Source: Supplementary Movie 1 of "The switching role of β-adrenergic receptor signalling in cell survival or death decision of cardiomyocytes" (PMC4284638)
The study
The authors combine a mathematical model with experiments on cultured adult rat ventricular cardiomyocytes to ask how the strength of β-adrenergic receptor stimulation affects cell fate. They use isoproterenol (ISO), which activates both β1 and β2 receptors.

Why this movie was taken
RP-cAMPS, a PKA inhibitor, was used to vary signalling downstream of the receptors while ISO stayed fixed. Four panels: Control (top left), 500 µM RP-cAMPS + 1 µM ISO (top right), 10 µM RP-cAMPS + 1 µM ISO (bottom left), 1 µM ISO alone (bottom right). RP-cAMPS was given for 2 h before ISO. Greyscale images, no fluorescent marker described. Automated microscope, one frame per hour, 0:00 to 12:00 h, 13 frames; no scale bar. The authors score survival by counting rod-shaped cells with intact sarcomeric structure. Caution: the Control and ISO-alone panels appear to show the same field, slightly shifted, so their labels may not be reliable.

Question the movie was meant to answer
Does the shape and survival of the cardiomyocytes over 12 h differ between these four conditions, and if so, how?

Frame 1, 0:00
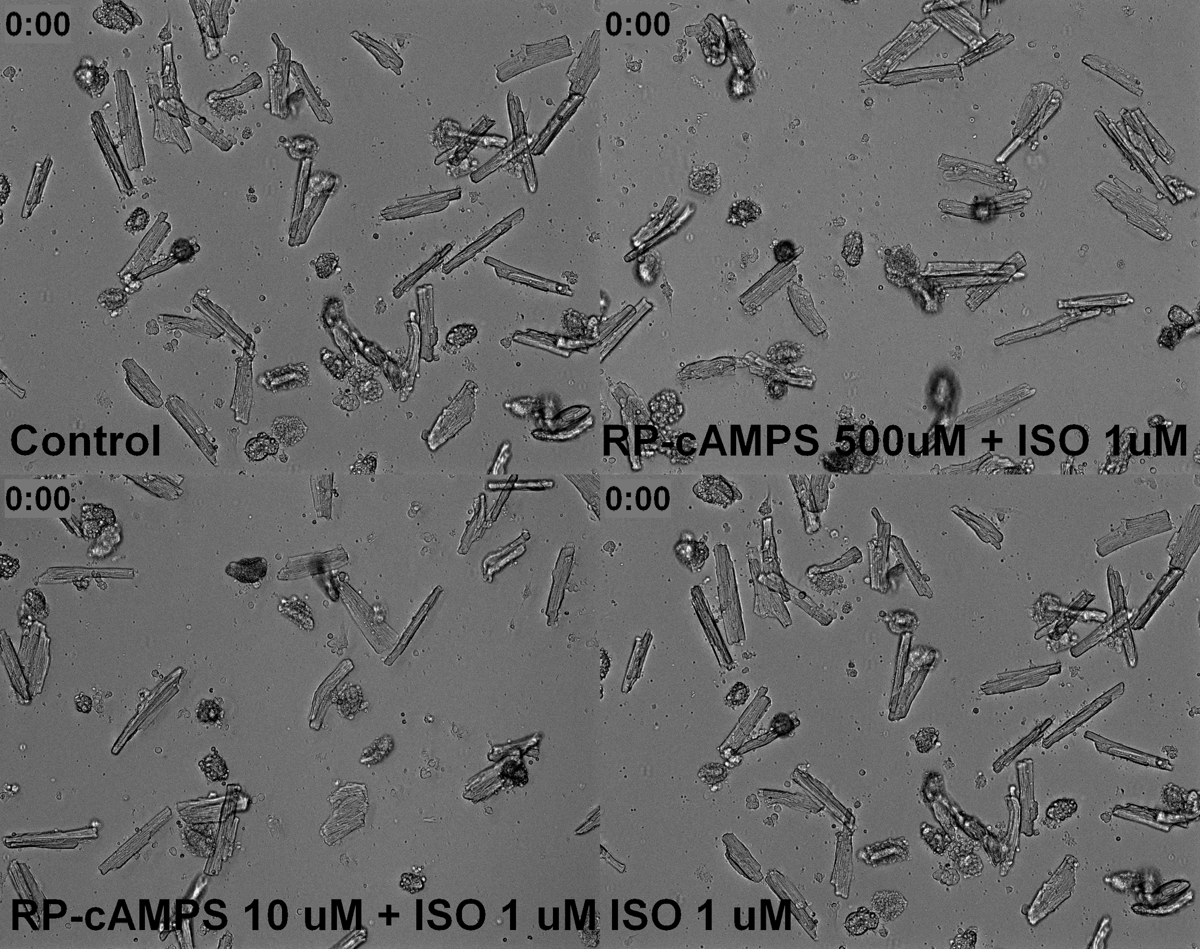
Adult rat ventricular myocytes are packed with aligned myofibrils that hold each cell in a stiff rod, and that shape lasts only while ATP and calcium control keep the sarcomeres relaxed between beats. A myocyte that loses this control typically hypercontracts into a blebbed, rounded mass, so rod shape is a fair proxy for survival. Isoproterenol acts on β1 and β2 receptors. Through Gs, cAMP rises and activates PKA, which phosphorylates L-type channels, phospholamban and ryanodine receptors, strengthening calcium cycling; in other work, sustained drive of this kind overloads calcium and kills myocytes, while β2-Gi and PI3K-Akt signalling can protect them. RP-cAMPS occupies PKA's cAMP sites without activating it, so the two doses test how much of the outcome depends on PKA.

At the start, most myocytes in every panel are intact rods with sharp, squared ends and lengthwise striation, as in the close-up at 500 µM. Scattered among them are rounded, granular, blebbed cells, probably casualties of isolation and plating, so this death cannot be attributed to ISO. Two hours of RP-cAMPS has left many rods intact. Control and ISO-alone show the same cells, so they cannot serve as independent conditions; the two RP-cAMPS fields are distinct.

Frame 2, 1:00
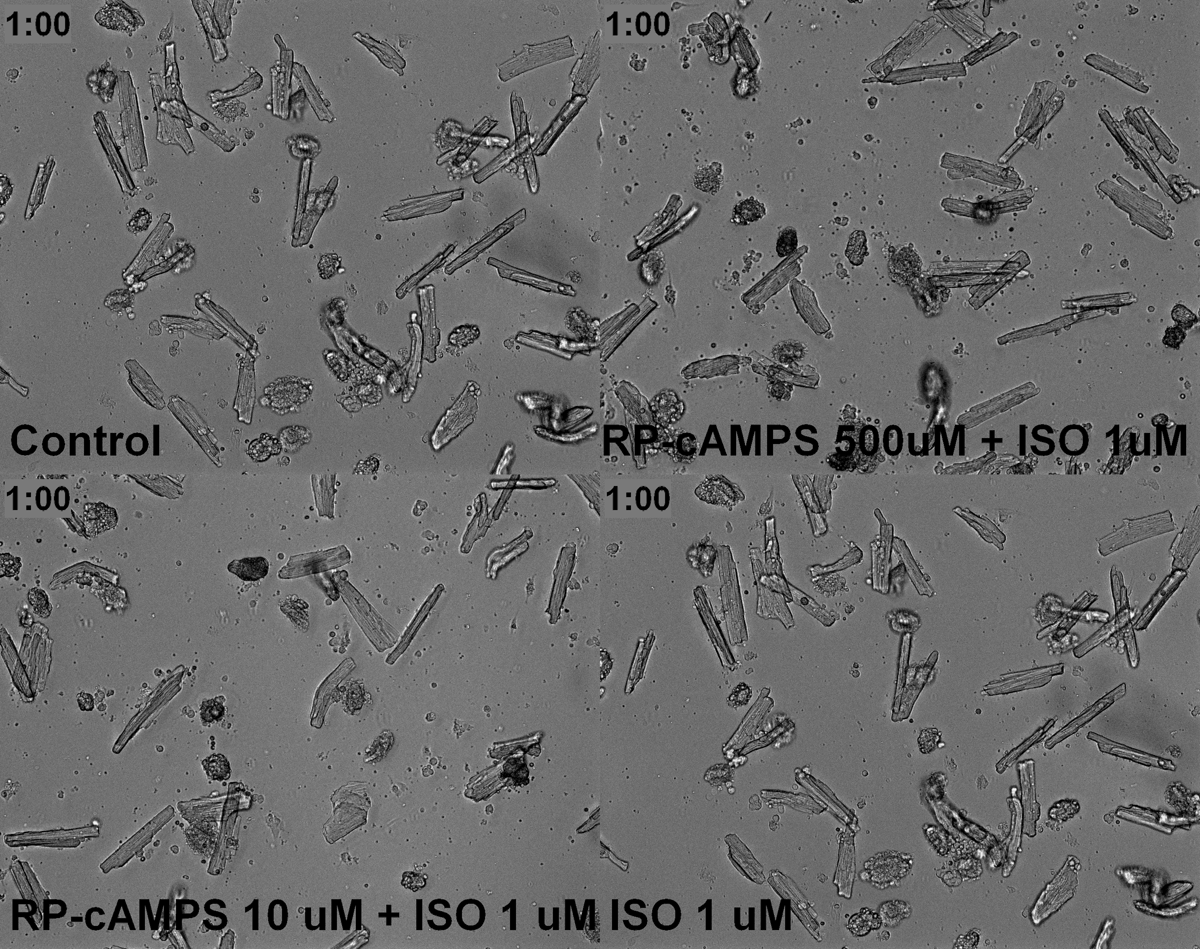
Nearly all the rods keep their shape through the first hour, so their myofibrils are still relaxing and 1 µM ISO has not caused rapid, widespread hypercontracture. At 500 µM RP-cAMPS, the rods keep their squared ends and I see no clear new collapse. The extra small particles around them may be settling debris or shed blebs, although a small focus change sharpens particles and cell outlines together.

The clearest change is at 10 µM. A long, straight rod near the field's edge has kinked in the middle and lost roughly a sixth of its length along its axis, with one end lifted, while an intact rod nearby keeps its length. It is probably starting to go into contracture, unevenly along the cell. A loose dead cell has left the clump nearby and now lies against it, so a push could contribute.

In the shared Control/ISO field, a short, already dead-looking cell goes from a narrow, banded bar to a broad, granular disc, which a loose cell turning over explains as well as swelling does. A compact, dark body on a rod's tip becomes paler and granular there, perhaps a dying cell whose membrane gave way. One or two cells per field cannot yet reveal a dependence on PKA.

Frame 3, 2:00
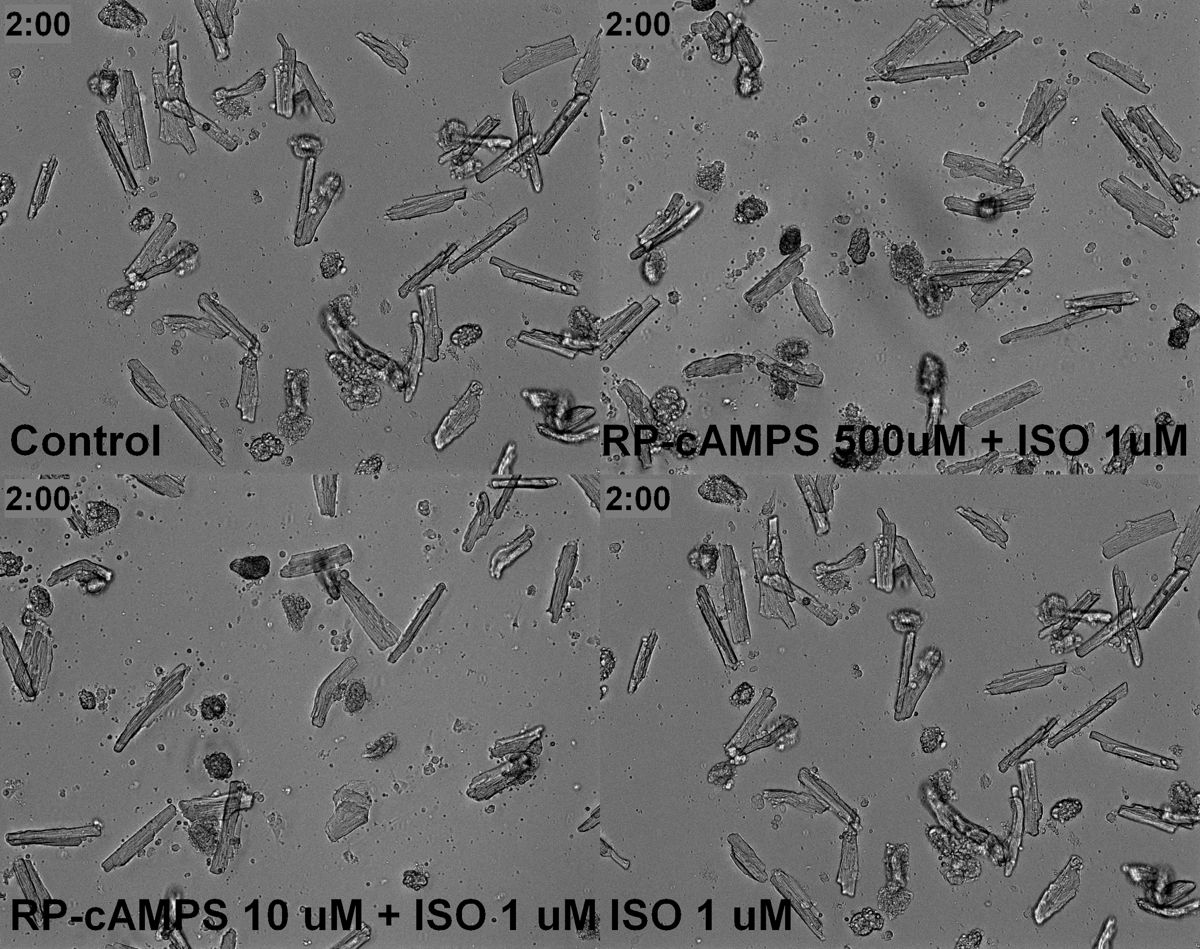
Most myocytes in all the fields still hold relaxed, aligned myofibrils two hours in, so any ISO toxicity is slow or confined to vulnerable cells. At 500 µM RP-cAMPS, the rods keep their squared ends and lengthwise striation, and I can follow no rod into collapse. A small spindle-shaped cell there, probably a fibroblast or other non-myocyte, has drawn in most of its two processes and rounded up, so it is alive enough to reshape itself.

At 10 µM, the rod that kinked last hour has not straightened. It is slightly shorter again, now about three quarters of its starting length, which favours a real, gradual contracture over a passive bend. Calcium overload or ATP loss could lock its crossbridges, though the frames cannot say which. In another group, the compact dark body lying on two short rods is becoming paler and granular.

In the shared Control/ISO field, the granular disc of the last frame is again a narrow, banded body, now upright. A collapsed myocyte does not re-extend, so a loose dead cell is probably tumbling between an edge-on and a flat view. The blurred granular body over one of two touching rods was there from the start, and both rods keep their shape. These changes still show no clear PKA dependence.

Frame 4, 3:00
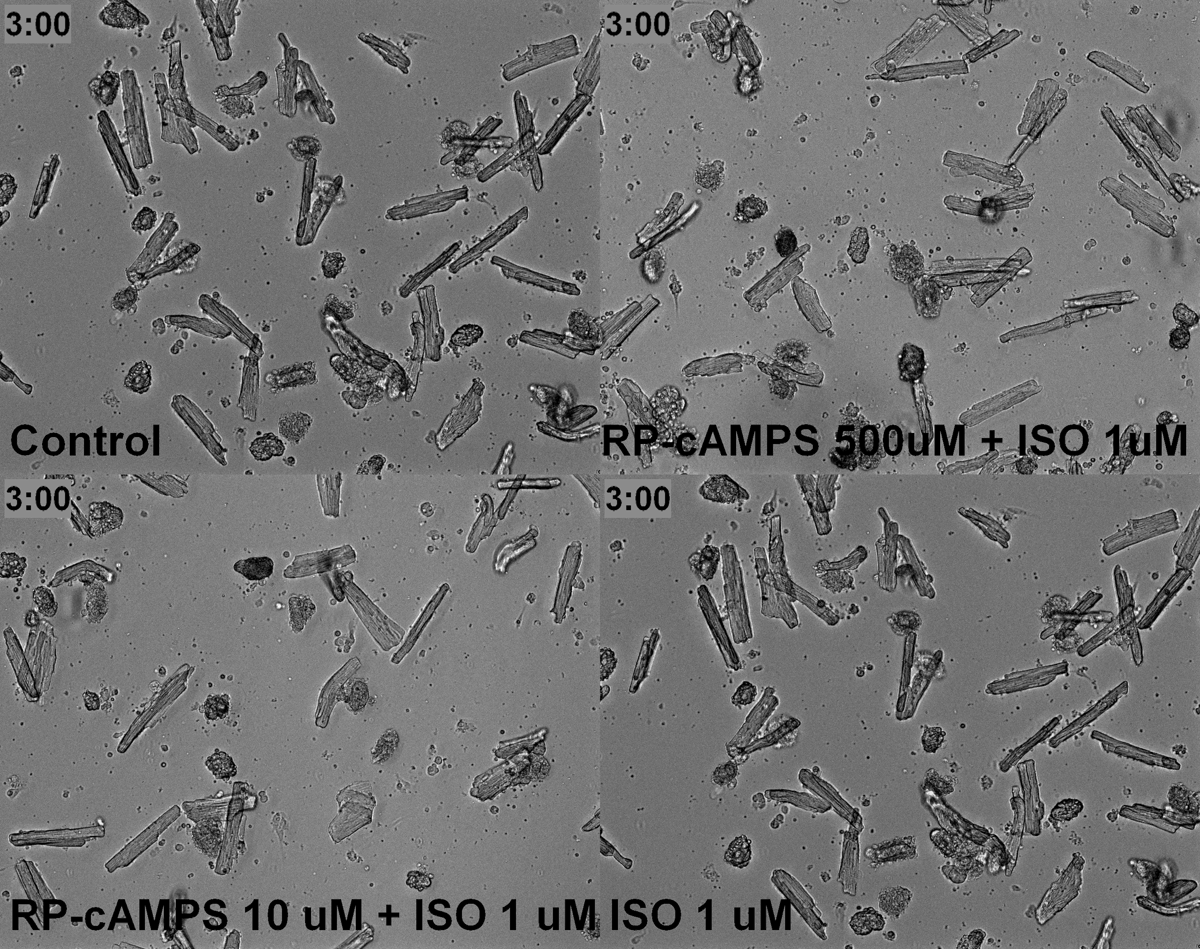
A myocyte in the shared Control/ISO field has lost control of its contractile machinery. A short rod lying near a longer one is replaced, within the hour, by a rounded, granular body. This is the clearest collapse so far and fits hypercontracture, in which crossbridges pull the sarcomeres together and the membrane blebs. Calcium overload or ATP loss could cause it, but with these unreliable labels it cannot be credited to ISO. The longer rod stays intact, so vulnerability differs from cell to cell. Nearby, the tumbling dead cell has swung back to its original direction, apart from a second granular mass, which supports movement of loose cells.

At 10 µM, the kinked edge rod holds the length it had at 2:00, about three quarters of the original, with its granular neighbour just below its lifted end. Its contracture has paused but not reversed. The dark body on the two short rods is now a pale, granular disc, as expected if a contracted cell's membrane has failed. At 500 µM, the rods persist, and the small non-myocyte that had rounded up extends its processes again. PKA dependence remains unresolved.

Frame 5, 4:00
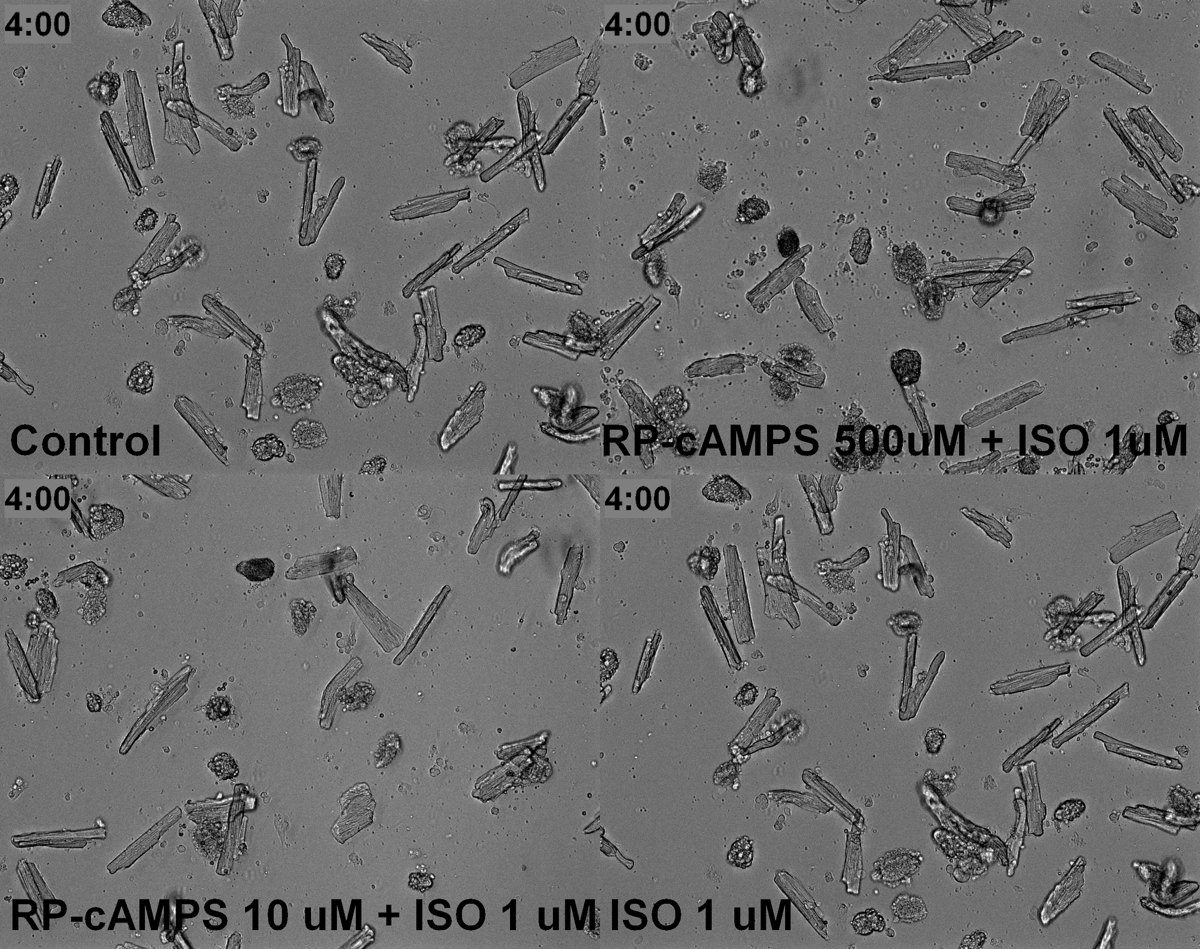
No rod collapses outright in this hour, so sarcomere control still holds in most myocytes, and the slow change is at 10 µM. There the kinked edge rod shortens again, to about 70% of its starting length, as its bent end draws in toward the kink. A contracture that creeps over hours in one half of a cell suggests local rather than whole-cell loss of calcium or energy control, though the frames report neither. The rod that was bent beside a round cell from the start is unchanged.

In the shared Control/ISO field, the narrow, banded body beside the upright rod is again a broad, blebbed disc. It has alternated between these two forms since 0:00, so this is an old dead cell turning over and not a new collapse. The loose granular body that lay over one of two touching rods has gone, leaving that rod slender and straight.

At 500 µM RP-cAMPS the rods keep their squared ends and striation. At the field's edge, a compact dark body becomes larger, paler and blebbed, probably a cell already dead or dying whose membrane has now given way and let in water. PKA inhibition may be protective, but so few losses cannot show it.

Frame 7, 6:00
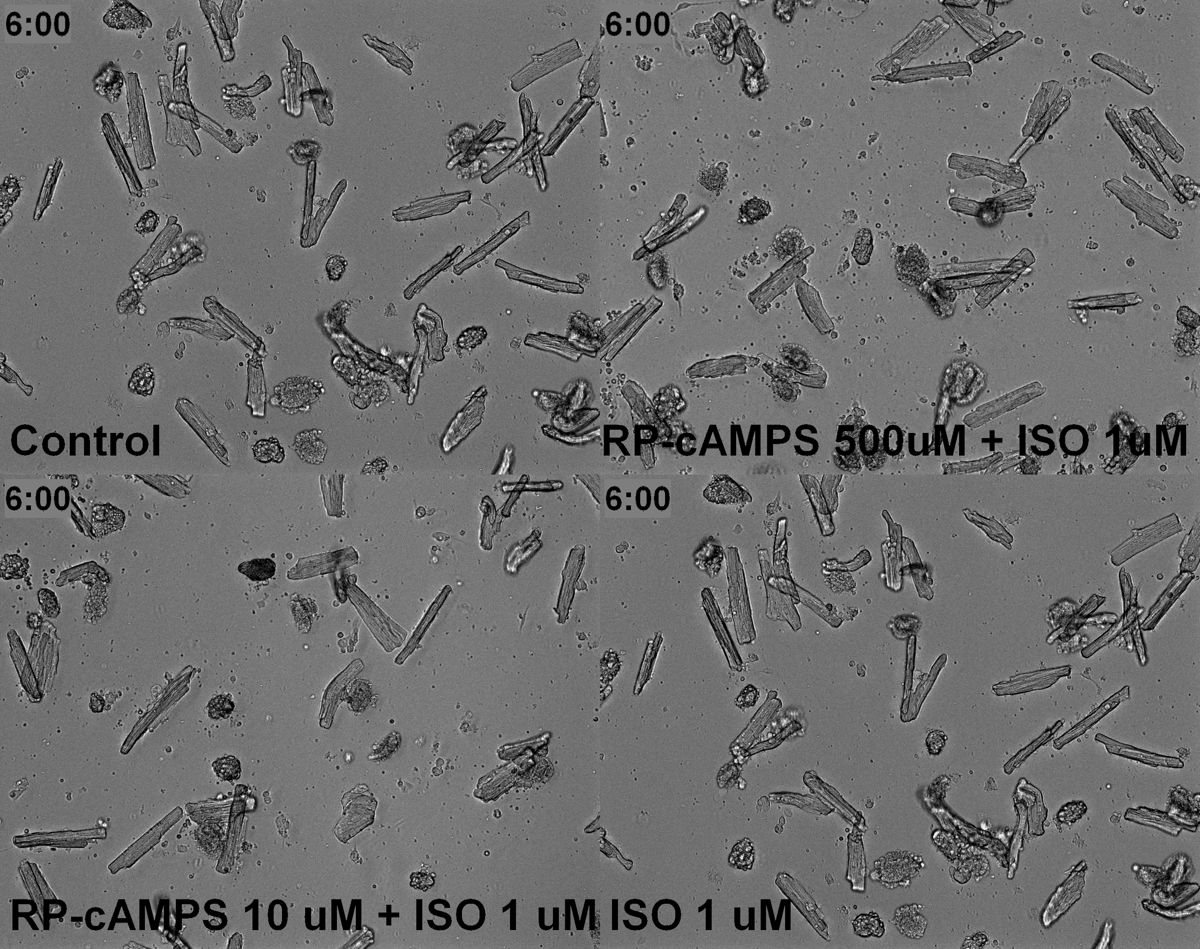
Myocytes are still failing or letting go one at a time, and the 500 µM RP-cAMPS field now loses a cell too. There, a long, slender rod lying beside another disappears between 5:00 and 6:00. The small granular fragment by its neighbour was already present, and no full-sized collapsed body takes its place, so it more likely detached and drifted away than hypercontracted; its loss says nothing firm about protection. Two compact, dark bodies had already become larger, paler and blebbed by 5:00; these were probably dying cells whose membranes gave way and let in water, though settling or turning could contribute.

In the shared Control/ISO field, a squared rod beside the large clump becomes shorter, curled and blebbed by 5:00 and stays so, fitting hypercontracture.

At 10 µM, the kinked edge rod is down to about two thirds of its starting length by 6:00, its bent end crumpled into granular material, so it is now probably lost. An already curved, bright cell is also about a sixth shorter than at 0:00. The rod beside the round cell, bent from the start, keeps its shape and survives. Most rods persist everywhere, leaving no clear dose dependence, although slow contracture is so far easiest to see at 10 µM.

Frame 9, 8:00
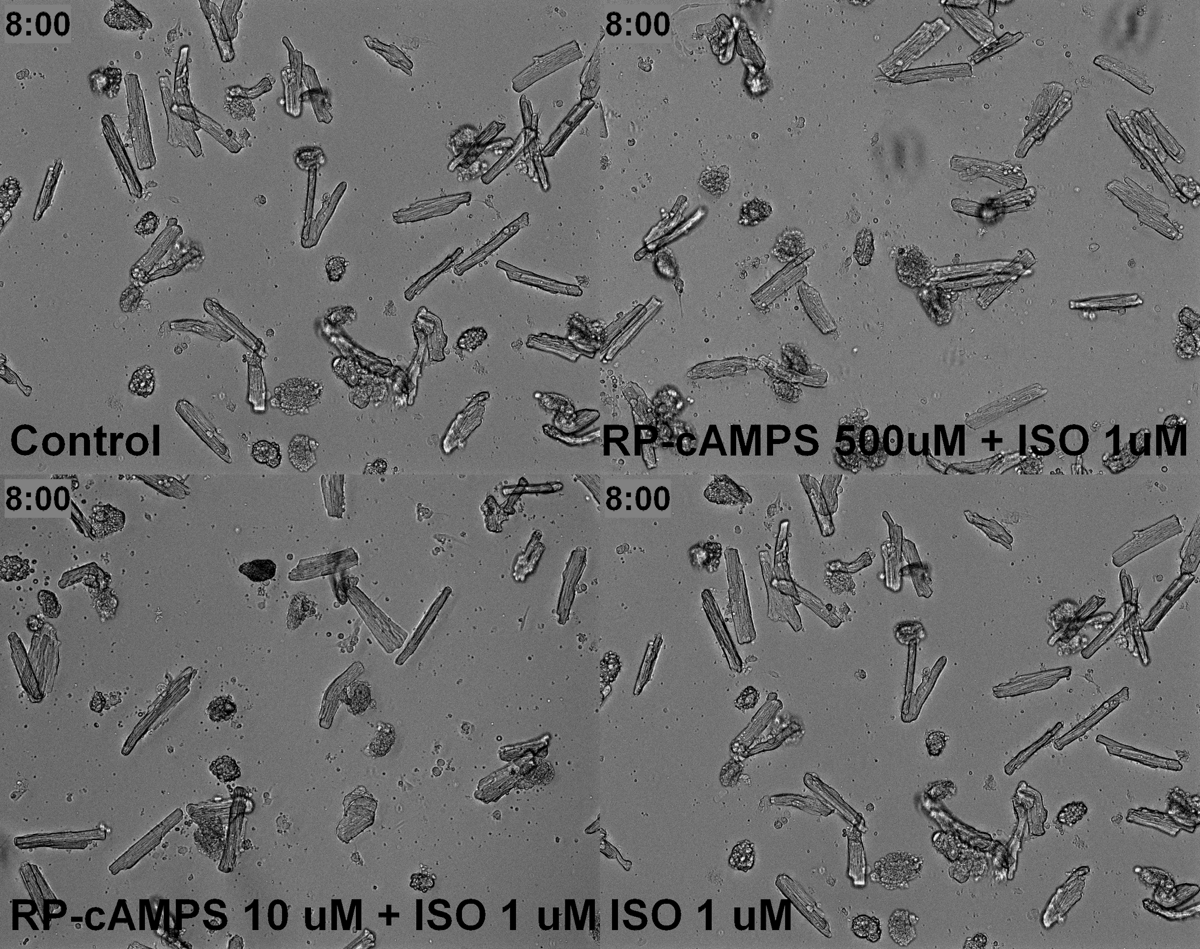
At 10 µM RP-cAMPS, myocytes that touch one another begin to fail together. A forked, upright rod whose tip had been curling for hours keeps its remaining length until 7:00, then loses about 30% of it and crumples by 8:00. In the same hour, the near end of the slanted rod touching it draws up and blebs. Hypercontracture fits, and the shared timing could mean spread through the contact, a tug, or one local stress acting on both. The bright, curved cell below straightens and becomes more blebbed, also fitting contracture; the rod bent from the start persists.

At 500 µM, most change comes from weakly attached cells: a large blebbed mass shifts by 7:00 and has gone by 8:00, and two blurred bodies, probably floating cells, hang above the focal plane. A slender rod that bridged two cells now stops short of its neighbour while still lying on its partner, so its end probably retracted by about a tenth of the pair's length. The apparent thinning of fine debris follows a focus shift.

The shared Control/ISO field keeps nearly all its rods, with one bright cell lost from its edge. Failures now look more frequent at 10 µM than at 500 µM, but one cluster cannot establish a dose effect.

